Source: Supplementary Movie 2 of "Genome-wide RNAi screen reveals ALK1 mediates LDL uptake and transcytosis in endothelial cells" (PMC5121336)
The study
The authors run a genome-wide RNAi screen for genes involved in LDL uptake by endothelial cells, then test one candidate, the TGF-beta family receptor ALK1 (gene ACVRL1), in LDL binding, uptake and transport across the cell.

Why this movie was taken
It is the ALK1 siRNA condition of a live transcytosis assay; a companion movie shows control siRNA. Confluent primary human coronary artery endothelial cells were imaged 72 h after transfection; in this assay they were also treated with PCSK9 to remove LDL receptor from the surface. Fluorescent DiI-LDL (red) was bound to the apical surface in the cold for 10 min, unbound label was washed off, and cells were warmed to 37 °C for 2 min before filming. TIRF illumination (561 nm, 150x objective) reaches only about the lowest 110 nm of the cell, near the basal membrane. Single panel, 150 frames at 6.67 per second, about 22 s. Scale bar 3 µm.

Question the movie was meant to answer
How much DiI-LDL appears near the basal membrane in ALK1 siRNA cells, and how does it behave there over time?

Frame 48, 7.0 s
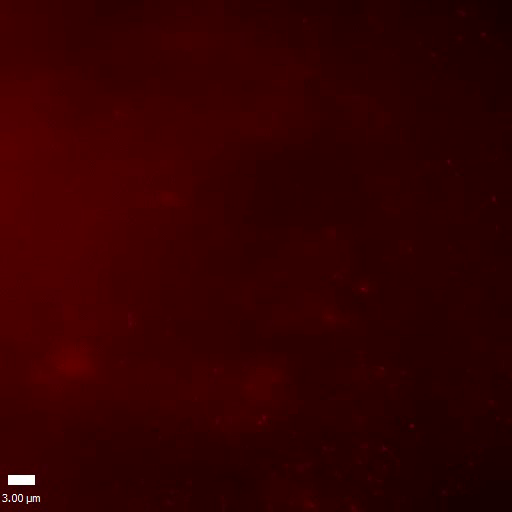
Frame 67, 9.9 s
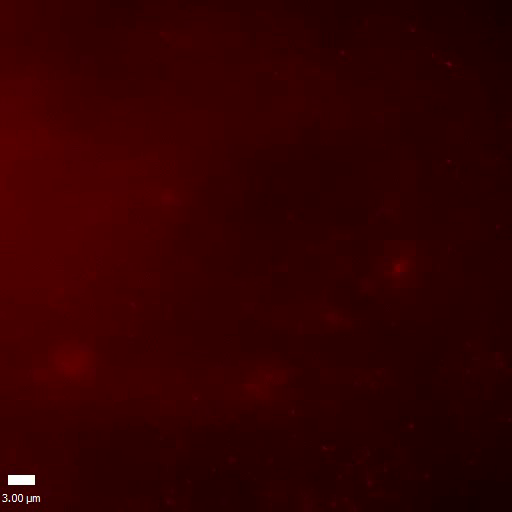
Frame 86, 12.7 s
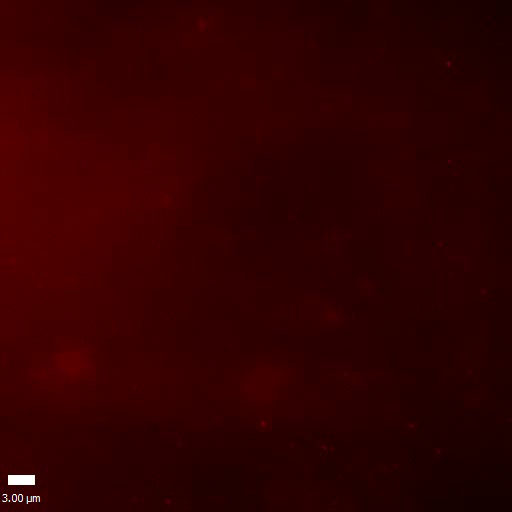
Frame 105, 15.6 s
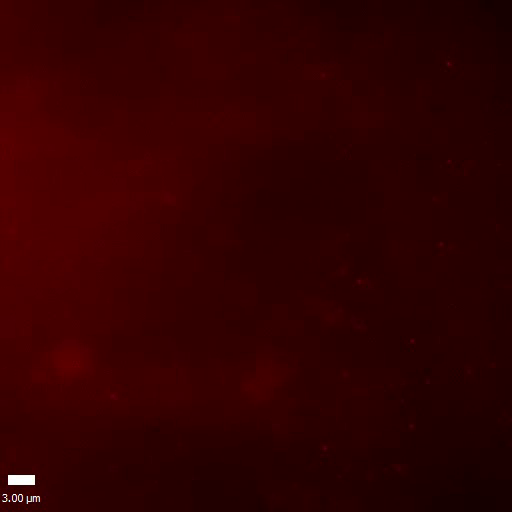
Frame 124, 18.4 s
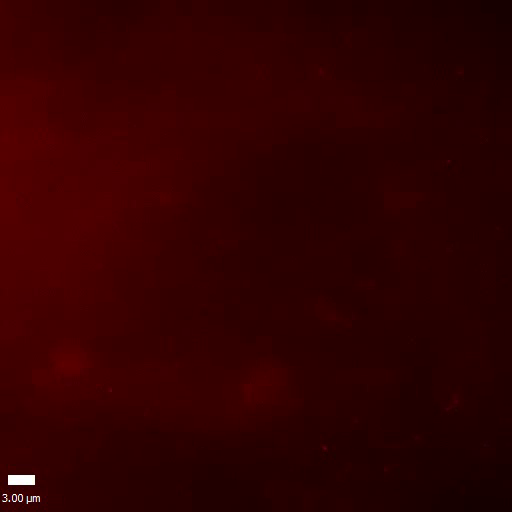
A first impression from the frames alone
A late carrier keeps its signal for about nine seconds although resident puncta lose most of theirs in under two. Frames: the outer carrier arrives by about 7.9 s and stays bright to 16.9 s, while resident puncta dim steeply from the first frame and the notes estimate about 80% loss by 1.6 s. Knowledge: bleaching depends on local exposure, so similar carriers at similar depth should fade at similar rates. Inference: either the outer carrier receives much less light or holds much more dye, or the early collapse is not mainly bleaching and includes a real, fast loss such as release, detachment or retreat of a population poised after warming. This matters because early loss is the largest change in the movie.

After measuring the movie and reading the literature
A late LDL spot that does not fade
One of 102 clearly new LDL spots at the bottom of an ALK1-depleted cell kept its brightness for nine seconds and then vanished, while most spots present at the start faded within two seconds; the movie does not show that this early fading is release of LDL rather than dye bleaching.

The tests that would decide the cause, fixed-cell bleaching, a delayed shutter and raw camera data, cannot be run on this file. Those that could be run do not favour the release reading.

The observation itself stands. One spot of 102 isolated late arrivals appears at frame 54, stays within about a pixel, holds its signal for 61 frames (+0.7 +/- 1.7% per second) and is gone by frame 115. Keyframes redraw it and the haze is steady, so it is neither a frozen block nor a change of light. Frame-1 puncta lose 67% by 1.65 s, and 0 of 108 isolated ones stayed above a quarter of their start for 60 frames.

Weak light at the site is not the reason: residents within 40 px fade faster than average (tau 0.64 s, n=8). Extra dye is not a simple reason, since independent dyes fade at the same fractional rate and 32% of isolated residents start brighter. A single dye is unlikely with about 19 expected per LDL, but cannot be excluded in compressed video.

The step from this spot to the early collapse fails. The contrast is rare versus common, not late versus early: one resident by the strict count, two by hand, is equally flat, and matched late arrivals fade like residents here (0.78 versus 0.77), though less in control. Amplitudes shrink across the population. The excess loss of spots that had seemed to need departure is not safe: simulated fading through H.264 also removes spots quickly. Bright-spot loss has no early peak, 0.038 per frame at first and 0.099 later, with the first window biased low. Against my reading, 42 of 98 residents end abruptly, no single fade rate fits the late survivors, and a JPEG mimic left the excess loss standing.

The fast fall repeats in the control movie (tau 2.35 s), so nothing shows it depends on ALK1. The flat carrier does not repeat strictly: 0 of 238, with one 7.8 s near-case that brightened before vanishing.

Seen: a still, unfading spot that ends suddenly. Untested: whether it docked, fused, or stuck to glass. The source assay counts stationary vesicles with sudden loss (Fig. 7a,b), and PMC5670330 analyses stationary duration for HDL. What remains new is one long example, of low interest.

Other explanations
1. Weaker light at the carrier site. Against: neighbours fade at least as fast. Exact depth unknown. About 5% as sole cause.

2. More dye. Fractional bleaching of independent dyes does not depend on dye number, and 32% of residents are brighter at frame 1. A self-quenched multi-LDL vesicle could hold a plateau but not end abruptly. About 10%.

3. Single fluorophore, one-step bleaching. For: flat then off. Against: brighter than 68% of isolated residents; about 19 dyes per LDL expected from 35 ng DiI per microgram protein with one apoB of 513 kDa (established knowledge). About 10%; needs raw data.

4. Free LDL, dye aggregate or debris sticking to and leaving the glass. For: still, sudden on and off, no approach seen. Against: washed, confluent cells. About 30%; not separable from a docked vesicle here, so overlaps the best explanation.

5. Codec or shutter artefact. Against: keyframes, steady haze. Below 3%.

6. Early fall mainly a release or retreat burst. Against: no early peak in bright-spot loss, same fall in control, graded dimming. For: 42 of 98 abrupt ends. About 7%.

7. Residents simply move off their sites. Lost bright spots are refound within 14 px in 24% versus 15% and 23% in time-shifted controls (control movie 22% versus 19% and 32%), so not shown.

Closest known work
Nearest: PMC5670330 (opened, passages): TIRF transcytosis of HDL, where tracks are analysed for how long a vesicle is stationary (docking) and for a signal drop in the last two time points. Same kind of event; different cargo and cells. Left as new: one LDL example of 9.2 s with no fade beside fast-fading neighbours.

PMC5121336 (opened): source; counts a stationary vesicle with sudden loss, gives no durations.

PMC11004410 (opened, passages): DiI-LDL in HCAECs; subdiffusive vesicles losing at least 3 SD in the last 5 time points. No such comparison in the passages read.

PMC12510203 (opened, passages): basal LDL vesicle number falls over minutes, much slower than here.

PMC7939458 (opened, passages): same assay with BMP-9; no docking time or bleaching found.

PMC1876815 (not opened, abstract only): asks whether TIRF exocytosis matches whole-cell secretion.

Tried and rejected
Local weak light: rejected by neighbours. Codec freezing: rejected by keyframes; abrupt losses show no clear lock to codec phase. 'Late arrivals do not fade' from long tracks: survivor bias; matched test gives 0.78 versus 0.77 here, though 0.93 (n=18) versus 0.74 (n=142) in control, so the movies disagree. 'More spots vanish than fading predicts': withdrawn as evidence for release after H.264 and MPEG-4 mimics. The H.264 mimics start with fewer spots than the real frame (144-311 versus 351), so they are no exact copy of the original codec. 'Same flat spots in control': withdrawn, 0 of 238 late arrivals on the strict test; (504,407) was lit before its track and lies at a crowded edge. Motion off site: no consistent excess over time-shifted controls. Five hand-placed diffuse blobs were misplaced and discarded.

